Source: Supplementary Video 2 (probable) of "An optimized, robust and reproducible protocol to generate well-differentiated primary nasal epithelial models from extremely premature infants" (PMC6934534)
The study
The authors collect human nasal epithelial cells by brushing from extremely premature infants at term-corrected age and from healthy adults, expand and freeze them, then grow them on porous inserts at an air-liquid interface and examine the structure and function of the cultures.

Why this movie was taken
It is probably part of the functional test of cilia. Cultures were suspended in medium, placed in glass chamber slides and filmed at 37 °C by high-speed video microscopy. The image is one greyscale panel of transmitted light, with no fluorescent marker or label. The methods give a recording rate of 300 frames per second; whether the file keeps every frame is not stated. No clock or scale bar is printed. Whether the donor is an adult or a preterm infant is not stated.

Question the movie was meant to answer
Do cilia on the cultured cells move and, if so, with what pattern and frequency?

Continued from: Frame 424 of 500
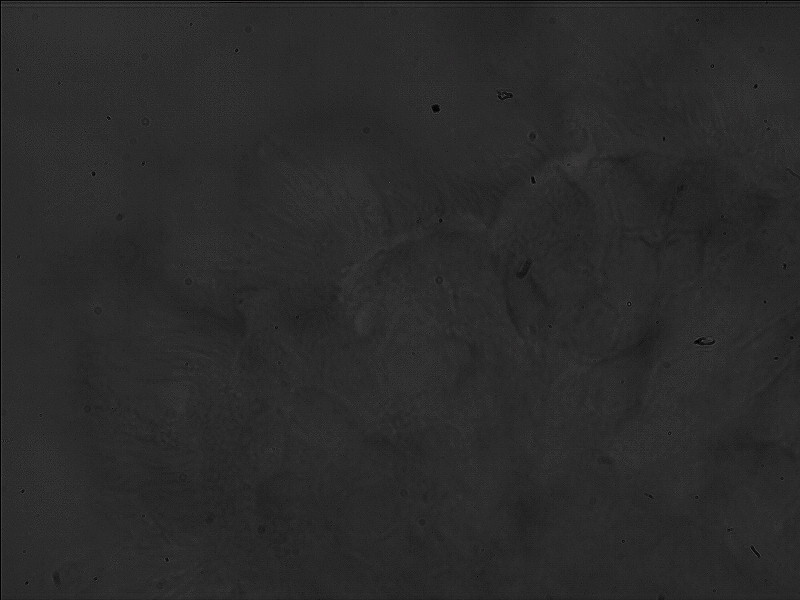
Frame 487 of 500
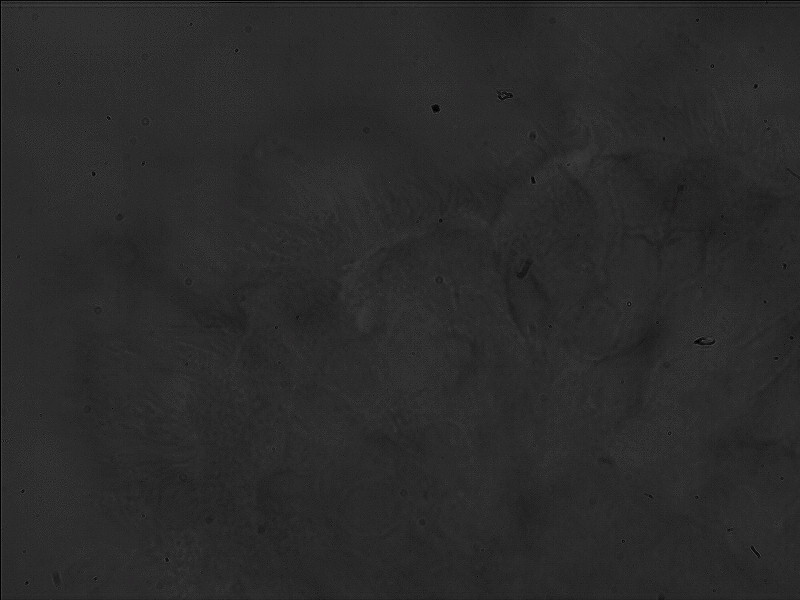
The cilia are still beating to nearly the end of the recording, though the rhythm on the notch's outer side now wobbles. Dark shafts show near frame 435 and are still there near 445; by 455 they form a smooth sweep, and distinct combs appear near 466 and 487. Successive beats here last between about 17 and 25 frames, around an average still close to 22, or 13–14 Hz if every frame was kept. Real ciliary beats vary from cycle to cycle, so this is jitter, not a change of rate.

The lower far-flank cilia slip by almost half a beat relative to the notch around frames 435–450, then return to nearly their former timing by about frame 480, while the upper flank stays closer to it. Weakly coupled oscillators can slip and recover like this, but two similar independent rhythms could do so by chance.

At the central cell's shoulder, smooth streaks have become short, distinct shafts. The anchoring cells rock together by well under a tenth of a cilium's length, far less than the shafts move, so axonemal bending remains the best explanation; no travelling wave is resolved.

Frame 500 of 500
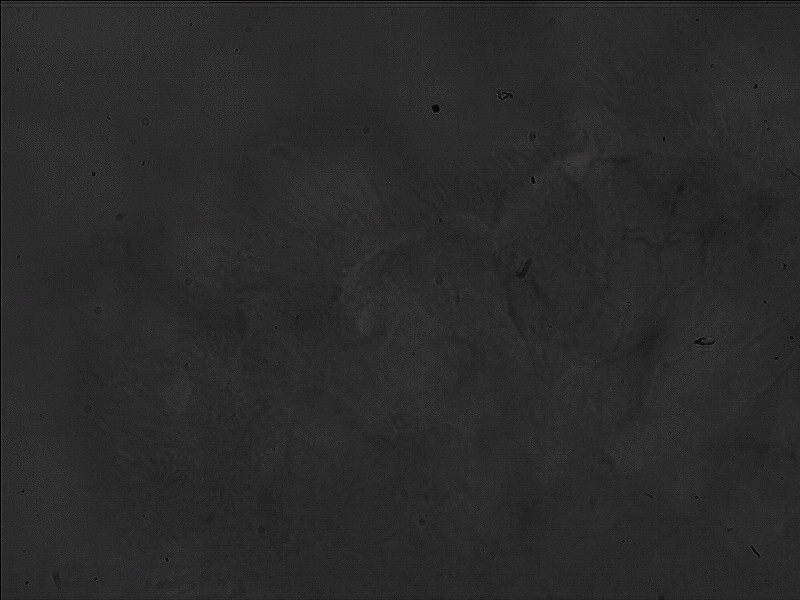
The multiciliated cells are still beating at the last frame, and over about 43 ms, if every frame was kept, neighbouring tufts again change pose in different senses. The notch cilia lose their dotted comb within a few frames and fold into a smooth, dark sweep. On the far flank, long streaks break into short, dotted rows. Grain at the central cell's shoulder gives way to softer streaks, while short, upright shafts stand out between the central and rounded cells and then slant over. Unequal rates and phases between tufts probably explain this, though differing cell orientations could contribute.

The anchoring cells make one of their widest swings around a nearly constant position, still less than a tenth of a cilium's length.

Across roughly 1.7 s, the repeated poses show that these cultured cells probably built working, dynein-driven axonemes. Each tuft beats at its own rate, from about 5 Hz on the rounded cell's crest through 7 Hz at the shoulder to 12–15 Hz around the notch and flank. Power-stroke direction and metachronal waves stay unresolved, so normal coordination or mucus transport is not demonstrated.

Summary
In this human nasal epithelial fragment, multiciliated cells use axonemal dyneins to slide microtubule doublets, and linkages between the doublets turn that sliding into bending. In the nose, coordinated bending moves mucus; here the cells are suspended in medium, so the movie tests the motor but not transport. Cilia fringing the clump beat from the first frames to frame 500 (about 1.7 s, if all 300 frames per second were kept). Tufts alternated between dotted and streaked appearances, probably as shafts turned toward the viewer and then lay flatter. Each tuft kept its own rate: about 5 Hz on the rounded cell's crest, 7 Hz at the central cell's shoulder, 13–14 Hz in the rest of the central tuft, the outer side of the notch and the far flank, and 15 Hz on the notch's inner side. Neighbours therefore often held different poses, as at frames 180 and 235. The joined cells rocked throughout as nearly one body, by at most about a tenth of a visible cilium's length, around a stable position.

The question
The movie shows clearly that cilia move. The simplest place to see it is the rounded cell's crest, where shafts lean toward the central cell near frames 25, 85, 143, 198 and so on, every 58 frames. Frequency can be given for each tuft, from about 5 to 15 Hz, provided the file keeps 300 frames per second. Healthy adult nasal cultures filmed at 37 °C gave 5–17 Hz [PMC12193728], so these rates are unremarkable, but the donor is unknown. Pattern is only partly answered: cilia bend back and forth rhythmically and neighbouring tufts are not synchronised overall, but power and recovery strokes and travelling waves cannot be distinguished. Normal coordination is not demonstrated.

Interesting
1. Tufts on one fragment beat at rates differing up to threefold. Cells might differ in maturity, cilium length, ATP supply or load. Confidence is high that the rates differ, because whole poses recur at each interval, and low for the cause. Rate maps combined with cilium length and maturity markers would test this.

2. The outer notch, the far flank and part of the central tuft share about 13.6 Hz. The upper flank stayed within about a quarter of a beat of the notch over some 20 beats, and the lower flank slipped by almost half a beat near frames 435–450 and then recovered. The inner notch cilia gained more than two beats in the same time. Hydrodynamic coupling, or coupling through the rocking sheet, could explain the shared timing, as could similar independent rates. The shoulder cilia run at half this rate, perhaps by chance. Confidence in coupling is low to moderate; longer recordings in more viscous medium would help.

3. The rocking contains rhythms near 7, 9, 10.6 and 15 Hz, close to the rates of individual tufts or twice the slowest one. This favours ciliary thrust over drift or focus as its cause, with junctions carrying the load. Confidence is moderate, since fluid flow driven by the same cilia could contribute. Tracking the borders before and after dynein inhibition would test it.

